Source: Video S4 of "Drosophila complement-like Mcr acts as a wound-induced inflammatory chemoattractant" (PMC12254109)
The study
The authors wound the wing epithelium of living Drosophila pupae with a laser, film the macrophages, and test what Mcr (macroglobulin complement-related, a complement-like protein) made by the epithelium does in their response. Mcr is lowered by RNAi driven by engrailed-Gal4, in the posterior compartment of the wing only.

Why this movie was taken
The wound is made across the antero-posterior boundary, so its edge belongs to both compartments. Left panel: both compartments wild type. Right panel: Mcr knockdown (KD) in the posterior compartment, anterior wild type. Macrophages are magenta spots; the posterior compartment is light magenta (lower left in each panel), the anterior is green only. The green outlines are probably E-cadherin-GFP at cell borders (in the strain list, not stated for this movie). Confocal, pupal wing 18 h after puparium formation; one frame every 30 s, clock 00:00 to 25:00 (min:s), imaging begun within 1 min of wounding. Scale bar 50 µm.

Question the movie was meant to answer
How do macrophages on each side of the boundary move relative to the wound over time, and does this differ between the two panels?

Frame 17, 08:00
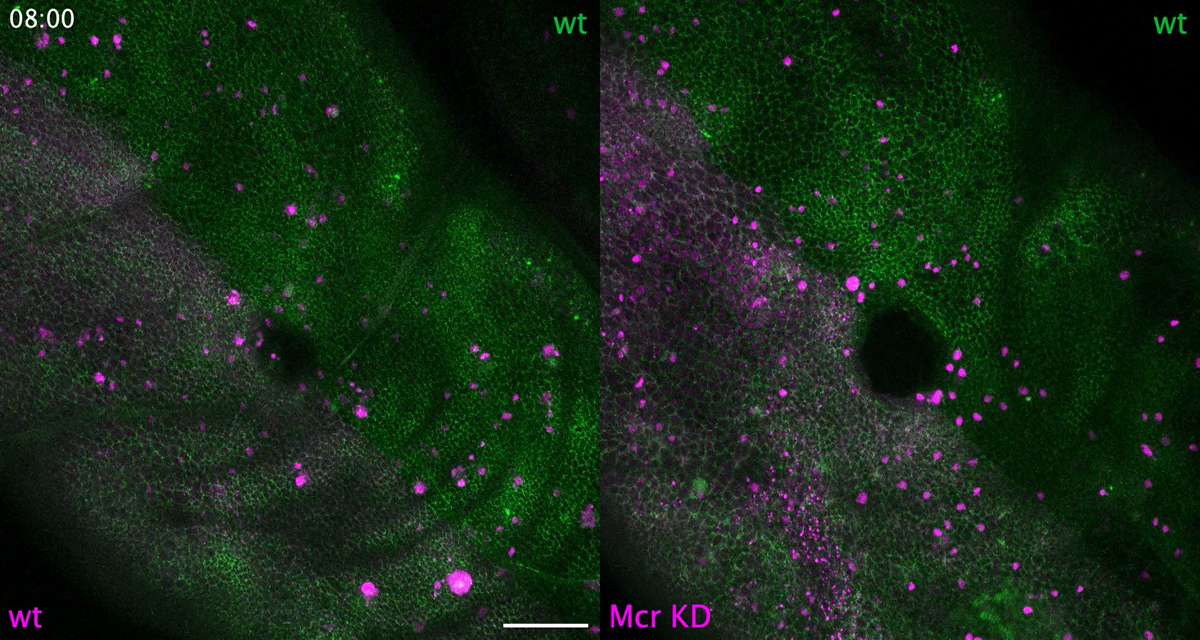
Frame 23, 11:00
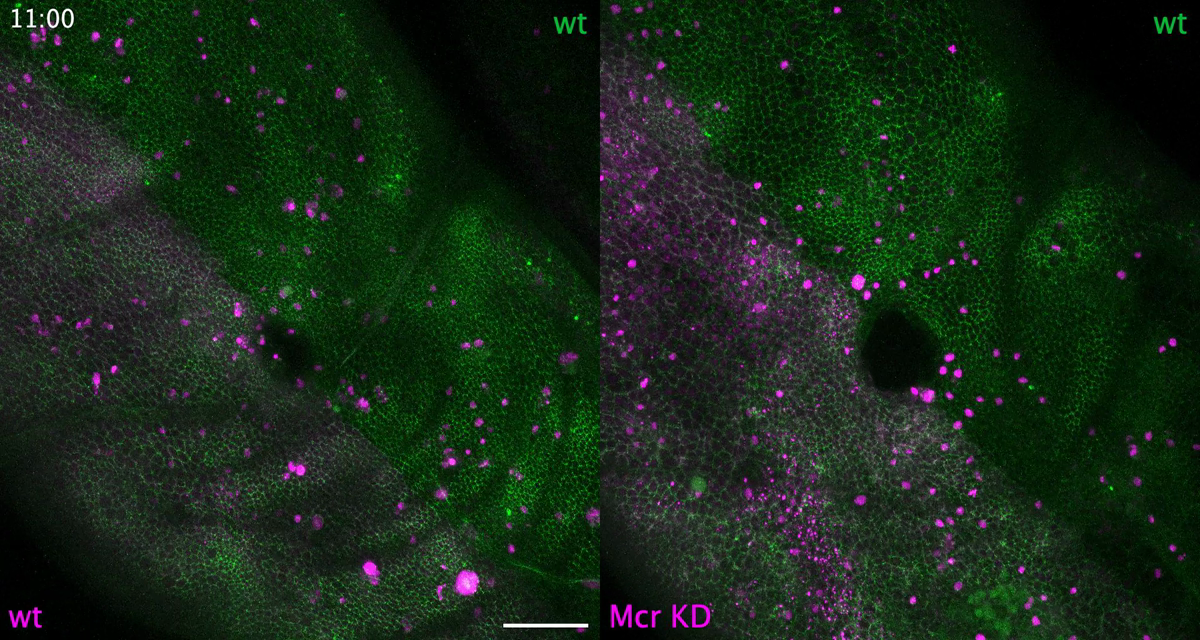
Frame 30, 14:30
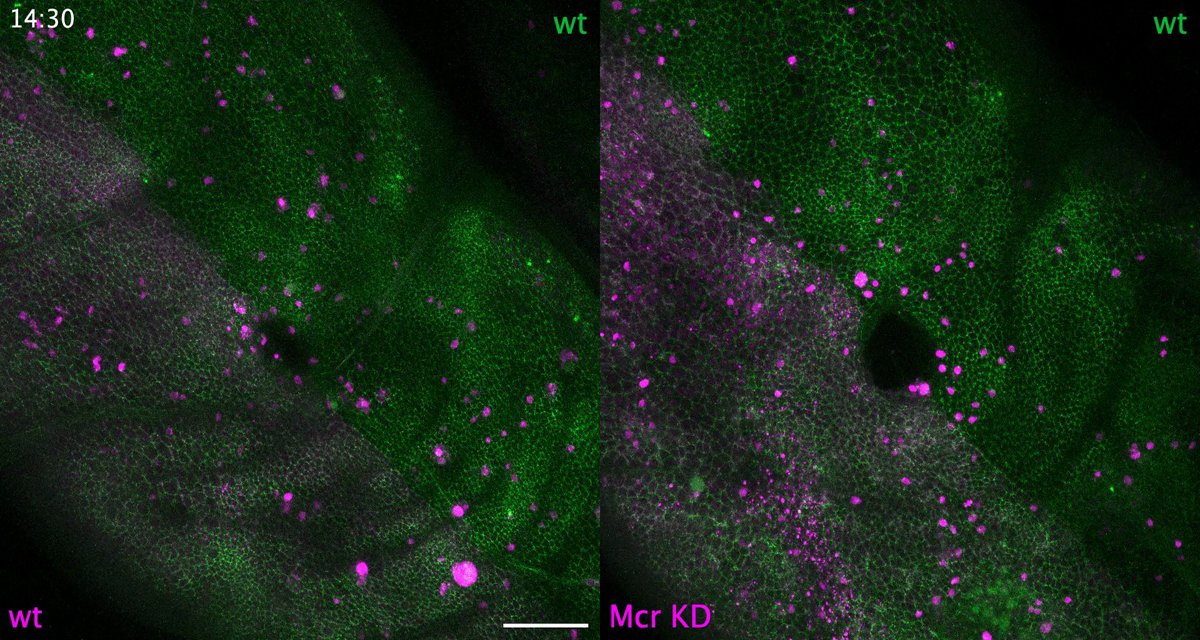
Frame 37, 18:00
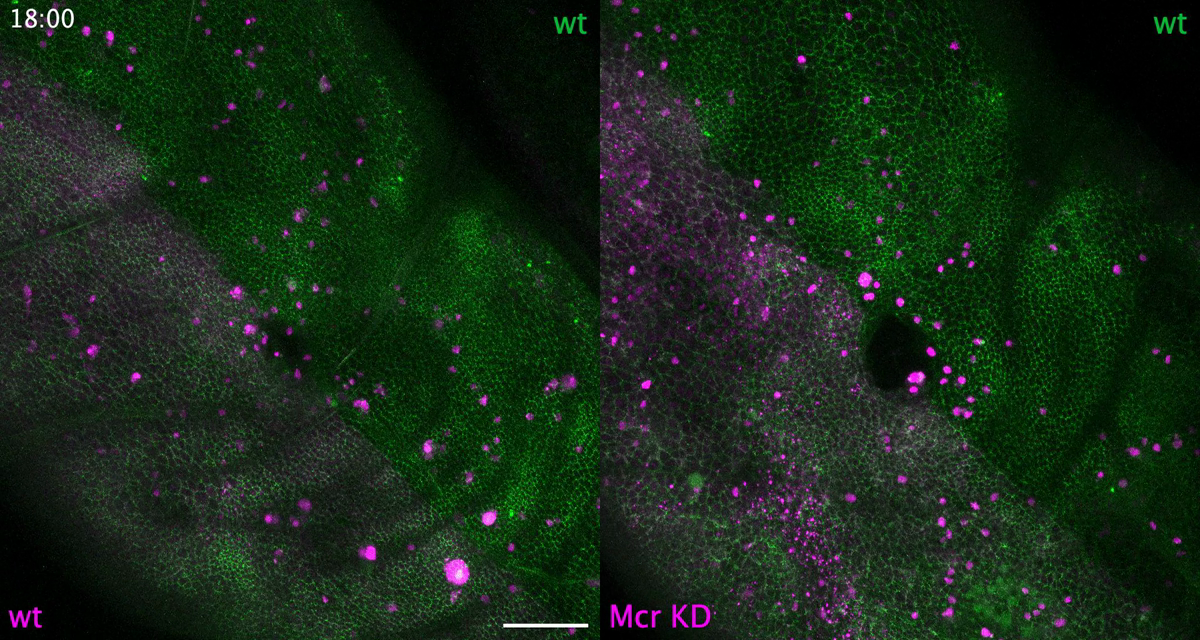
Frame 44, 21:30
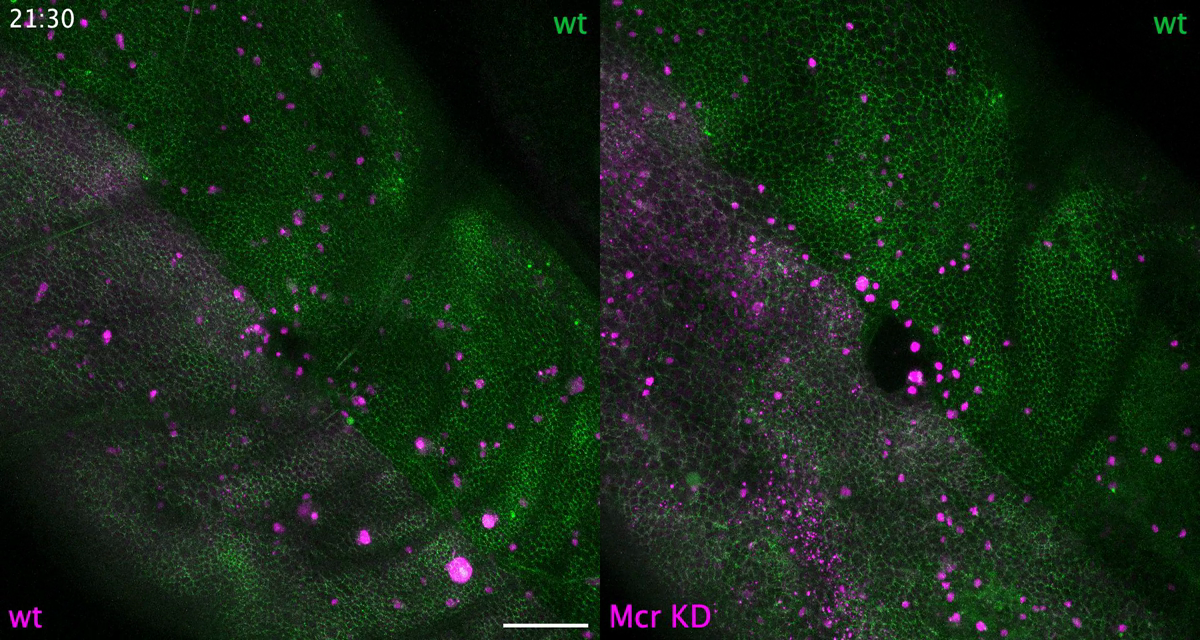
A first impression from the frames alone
Two macrophages use the boundary as a lane in opposite directions. Seen: a large round cell lying on the boundary travels some 40 to 50 µm away from the wound, mainly between about 08:00 and 18:00, and then stops. Over the same period a cell with a dim, spotted halo beside its bright spot travels roughly 30 µm along nearly the same line toward the wound, and is still advancing slowly at 25:00. The opposite directions argue against hemolymph flow or tissue drift as the common cause. Inference: neighbouring cells seem to differ in what they respond to or whether they respond, for example because one is already loaded with debris. The notes report the sideways cell but not its counterpart.

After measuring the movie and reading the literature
Two immune cells move opposite ways near a wound
Two large immune-cell objects about 110–125 µm from a fly wing wound really do move in opposite directions, and at that distance both directions are common; only the length of the outward run is unusual (the longest of 148), and the two do not share a lane along the compartment boundary.

Macrophages in the fly pupal wing wander without injury, and a wound biases that wandering most strongly close by. The first reader singled out two large objects below and to the right of the wild-type wound that move in opposite directions, and proposed a shared boundary lane and a difference in what neighbours respond to.

The limits first. This is one pair in one panel. No marker shows what the cells carry, no unwounded movie is available, and I fitted no random-walk simulation. One measurement speaks against calling everything ordinary: the outward run is the longest of 148 control tracks beyond 90 µm (43 µm; next 30 µm).

The opposite motion is real. After drift correction one object moves 43 µm, nearly all away from the wound, between frames 17 and 37 and then stops; the other moves 42 µm toward it between frames 20 and 51. A tracker built for large objects recovers both. The tissue shifts only a few micrometres, together, and no exchange between the two is seen. The second object is a halo with two or three lobes, so it may not be one cell.

A shared lane on the boundary is contradicted for this pair: the first veers 13–15 µm off it, the second is 13–24 µm off throughout, and they are 17–20 µm apart while abreast. Boundary guidance of other cells is not excluded; the knockdown panel leans that way.

The mixed direction needs no special cause. Within 60 µm, cells that move more than 15 µm go 14 toward and 0 away; at 130–160 µm, 6 and 5. At 90–130 µm 15 of 21 still go toward, so the cue has not vanished there. In the control panel of Video S3 the same bins give 10:1, 4:8 and 5:7. Antiparallel neighbours are as frequent as shuffled headings predict in both control panels (24% and 28%), though rarer in this movie's knockdown panel (10% against 24%). Large-object runs of at least 20 µm split 9 away and 7 toward here, 11 and 8 in Video S3. This fits the paper's bias plots (Figs 2B, 3C) and the earlier model.

Load with debris is untested. Both objects look loaded, and published effects are slowing or failure to respond. Size did not predict heading consistently, but that tracker missed the outward run.

What remains is one unusually long outward run of unknown cause. The paper does not describe it; mixed headings at this distance are covered by its model.

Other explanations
1. Individual difference in response, for example by load, or a local target drawing A away (about 15%). Seen: both objects are large and look composite; a spot joins A; A's run is 1 of 148. Untested: load, receptor state, target. Against: both look loaded, so load does not separate them; published load or corpse effects are mainly slowing or failure to respond. Size against movement toward the wound at 90–160 µm: rho 0.10 (p 0.45) here, -0.19 (p 0.12) mmc4 control, 0.21 (p 0.03) KD here, -0.12 (p 0.14) mmc4 KD (drift not corrected). That size test used the first tracker, which broke A's track and did not record its run; checks's tracker also lists no control run of 30 µm away, so it too missed A. Both are weak evidence against this rival.

2. Guide structure not at the boundary, such as a vein or fold (about 8%). Not tested. Boundary alignment itself: within 25 µm against 25–80 µm, mean |cos| 0.67 (n=9) against 0.73 here; 0.78 (n=30) against 0.69 in mmc4 control; 0.86 (n=22) against 0.62 in the KD panel here; 0.70 against 0.65 in mmc4 KD; isotropic 0.64. Three of four panels lean toward alignment near the boundary, the KD panel clearly; wound direction and drift confound this. For this pair a lane on the boundary is contradicted.

3. Identity or depth effects: lobe change within B, A changing depth or merging in an 11 µm projection (about 5%). Seen as changes of brightness; an A–B swap is not seen.

4. Shear or hemolymph flow (about 2%). Shear is excluded by a check. Flow is only argued against, by the opposite headings and different start times.

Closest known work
NEAREST: PMC4985561 (Weavers 2016, opened). Same tissue; biased-persistent walk; cells within 100 µm respond first, more distant ones later; desensitisation after a first wound. Left over: one pair of counter-moving large objects, and the length of A's run.
PMC12254109 (source, opened): same model and this movie; the pair is not described.
PMC6516643 (opened): in simu mutant fly embryos, macrophages that fail to respond to wounds associate with uncleared apoptotic cells; engulfment is not required. Different stage and genotype.
PMC4819607 (opened): vacuolated zebrafish macrophages slow down or fail to respond while normal ones migrate. The effect is immobility, not an opposite heading.
PMC3413999 (opened): neutrophils leaving a zebrafish wound are better described by diffusion than by repulsion.
PMC8060507 (opened): excess Spitz reduces recruitment of distal fly macrophages in particular.
PMC8062135 (abstract opening only): functionally distinct fly macrophage subpopulations.

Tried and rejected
Drift as cause: too small. Lane on the boundary for this pair: contradicted; the first boundary map for A was contaminated by A's own brightness. Size against heading: no consistent sign, but the tracker missed A's run. Antiparallel neighbours: no excess in either control panel, a deficit in the KD panel here, none in mmc4 KD (85/376, 23% against 25%). Small-nucleus trackers break A, so their lack of long outward runs was not used; a large-object tracker that recovers both A and B was added. Counts vary with tracker settings: at 90–160 µm a check gives 15:11 and a check gives 21:11 for this panel; mmc4 control 12:11 and 9:15.

